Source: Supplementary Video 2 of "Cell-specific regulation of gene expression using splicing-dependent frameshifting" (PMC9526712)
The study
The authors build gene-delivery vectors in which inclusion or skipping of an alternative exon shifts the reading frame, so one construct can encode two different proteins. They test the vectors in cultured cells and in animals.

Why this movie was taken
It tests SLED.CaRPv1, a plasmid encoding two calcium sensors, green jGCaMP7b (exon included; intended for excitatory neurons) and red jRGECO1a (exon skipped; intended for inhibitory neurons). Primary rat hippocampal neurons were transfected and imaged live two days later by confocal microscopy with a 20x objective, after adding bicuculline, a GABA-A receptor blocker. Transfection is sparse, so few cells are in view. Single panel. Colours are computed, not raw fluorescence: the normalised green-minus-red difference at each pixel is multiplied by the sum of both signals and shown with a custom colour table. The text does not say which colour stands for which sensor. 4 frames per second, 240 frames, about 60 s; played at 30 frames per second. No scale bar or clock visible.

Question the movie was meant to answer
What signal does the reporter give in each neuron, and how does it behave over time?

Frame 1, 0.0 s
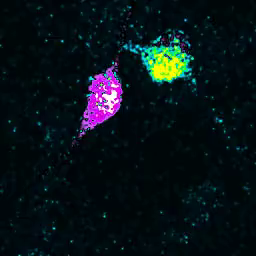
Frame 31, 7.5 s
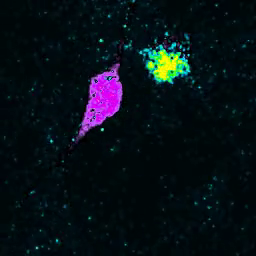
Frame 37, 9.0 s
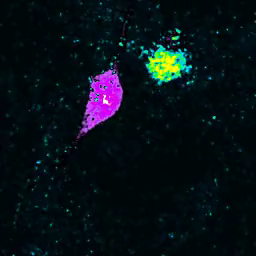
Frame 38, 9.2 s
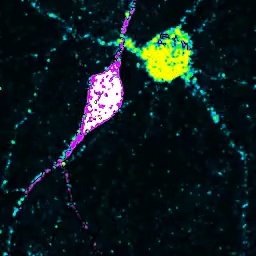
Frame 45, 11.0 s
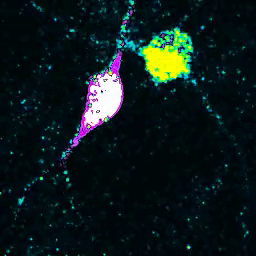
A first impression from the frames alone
A fixed part of the rounder soma carries weak spindle-type sign at rest and flips mostly to the cell's own sign during each burst. Seen: in quiet periods (3.2, 8.5, 18.8, 22.0, 40.8 s) the upper soma holds a band of weak opposite-sign pixels. In every burst (9.2, 22.8, 42.5, 54.2 s) the same region fills largely with the cell's own sign, leaving a few opposite-sign pixels enclosed by strong signal, almost ring-like at 54.5 s. Inference: the apparent sensor identity of this region depends on calcium state, so it is not a pure splicing readout. The region could be an eccentric nucleus from which the dominant sensor is excluded, a store of calcium-insensitive second-sensor fluorescence (jRGECO1a is known to accumulate in lysosomes in some neurons), low-level co-expression, or an overlapping process. If co-expression, exon selection in this cell is incomplete and is most visible where the main sensor is sparse.

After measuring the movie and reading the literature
Upper soma looks mixed-colour because green is sparse
In one neuron, a patch of the cell body sits near zero on the green-minus-red scale at rest and turns green in each of four calcium bursts, most likely because red signal fills the whole cell body while the green sensor is sparse there, so the colour change need not mean any change in splicing.

One neuron in one movie was tested, over four bursts. The decisive measurement, raw green and red traces of the region, could not be made because only rendered figures are available; nor could a bleed-through control or nuclear marker be checked.

The upper cell body of the rounder, green-sensor neuron does behave differently. At rest it lies near zero on the green-minus-red scale with scattered purple pixels; in 4 of 4 bursts it turns green, own-sign pixels rising from 31-43% to 85-89%. The lower soma has almost no purple in either state, and the similarly dim rim and dendrite have little. The region is fixed: resting purple maps from two halves of the rest frames correlate at 0.84, and drift is negligible.

The original wording was too strong. Purple is a minority: no pixel is purple in more than 38% of resting frames, and individual purple pixels barely persist. Purple falls in 4 of 4 bursts at loose and middle thresholds, but at a strict one it rises in two and is unchanged in two, because pixels that stay purple brighten. So a near-zero region of noisy sign becomes mostly positive. The ring is partial.

The paper's figures supply most of the explanation. Fig. 3g shows red filling the whole rounder soma while green is concentrated low and only partly reaches the cap in bursts. Supplementary Fig. 7c shows the cap redder. Whole-cell traces show both channels rising, green more. The movie multiplies the difference by the sum. A simulation with values I chose reproduces mixed sign at rest and mostly positive sign in bursts if green rises more than red, but not if both rise equally. That shows sufficiency, not cause; no change in splicing is required.

Why green is sparse there is untested. An eccentric nucleus excluding GCaMP is my leading choice, below even odds; GCaMP is known to be excluded and R-GECO without an export signal is not. Against it, the region is a crescent around a convex bright body and decays like rim cytoplasm, so the bright body may itself be a GCaMP-filled nucleus, a minority pattern. Lysosomal spots are disfavoured. Red co-expression is likely but autofluorescence plus bleed-through remains possible.

The other movie does not repeat it (0 of 1): its small green cell shows no such region, though one of four cells carries both signs at once. The paper shows the raw evidence; the passages I read do not discuss it. It is a modest caution about reading identity from this display.

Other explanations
1) Cap is organelle-rich or thin cytoplasm and the bright ball a GCaMP-filled nucleus, about 35%. For: crescent; cap decay follows the rim (about 0.2-0.3 of peak left late in the decay window, ball about 0.6-0.7, though the ball is display-saturated). Against: greener edge; nuclear filling is the minority pattern.
2) Real jRGECO1a co-expression (incomplete exon selection) supplies the red in this cell, about 60%; compatible with the main explanation. For: even red where green is weak, which green bleed-through alone would not give; red rises in 4 of 4 bursts. Against: its red trace closely copies its own green trace, as bleed-through would; constant autofluorescence plus bleed-through is not excluded; no single-sensor control was found in the source.
3) Calcium-insensitive lysosomal jRGECO1a, about 5%. Against: no stable puncta, red looks even, two days of expression; PMC4846379 found fewer puncta in culture. Low resolution in the printed panels limits this.
4) Overlapping process of the spindle cell, under 5%: the red outline is a complete disc; no such process in the Azurite panel.
5) Drift, focus or codec artefact, under 5%: drift at most 0.2 px, map reproducible.

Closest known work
Nearest: PMC4846379 (opened): GCaMP naturally excluded from the nucleus, R-GECO without NES fills cytoplasm and nucleus, jRGECO1a accumulates in lysosomes. Same: the two sensor families distribute differently in a soma. Left as new: only their combination in one splice-driven vector shown as a green-minus-red map, where a region changes sign with calcium.
PMC5904127 (opened): two days after transfection about 50% of cortical neurons have nuclear-excluded and about 10% nuclear-filled GCaMP3. Same: plasmid, two days. Differs: GCaMP3, no red calcium sensor.
PMC12370356 (opened): bichromatic exon reporters in Drosophila give graded two-colour ratios. Differs: static fluorophores, no calcium dependence.
PMC1950097 (not opened; listing only): somatic calcium generates nuclear transients in hippocampal neurons.

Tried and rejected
Fixed puncta: rejected, purple pixels barely persist. Nucleus versus cytoplasm by kinetics: inconclusive, the ball saturates and the index is nonlinear. First regions in Supp. Video 1 missed the cells; repeated with corrected positions. Colour-table inversion is approximate (median residual 3 RGB units, 95th percentile 32), so signs were recounted with direct RGB thresholds. One search for other dual-sensor splice vectors found only the source.

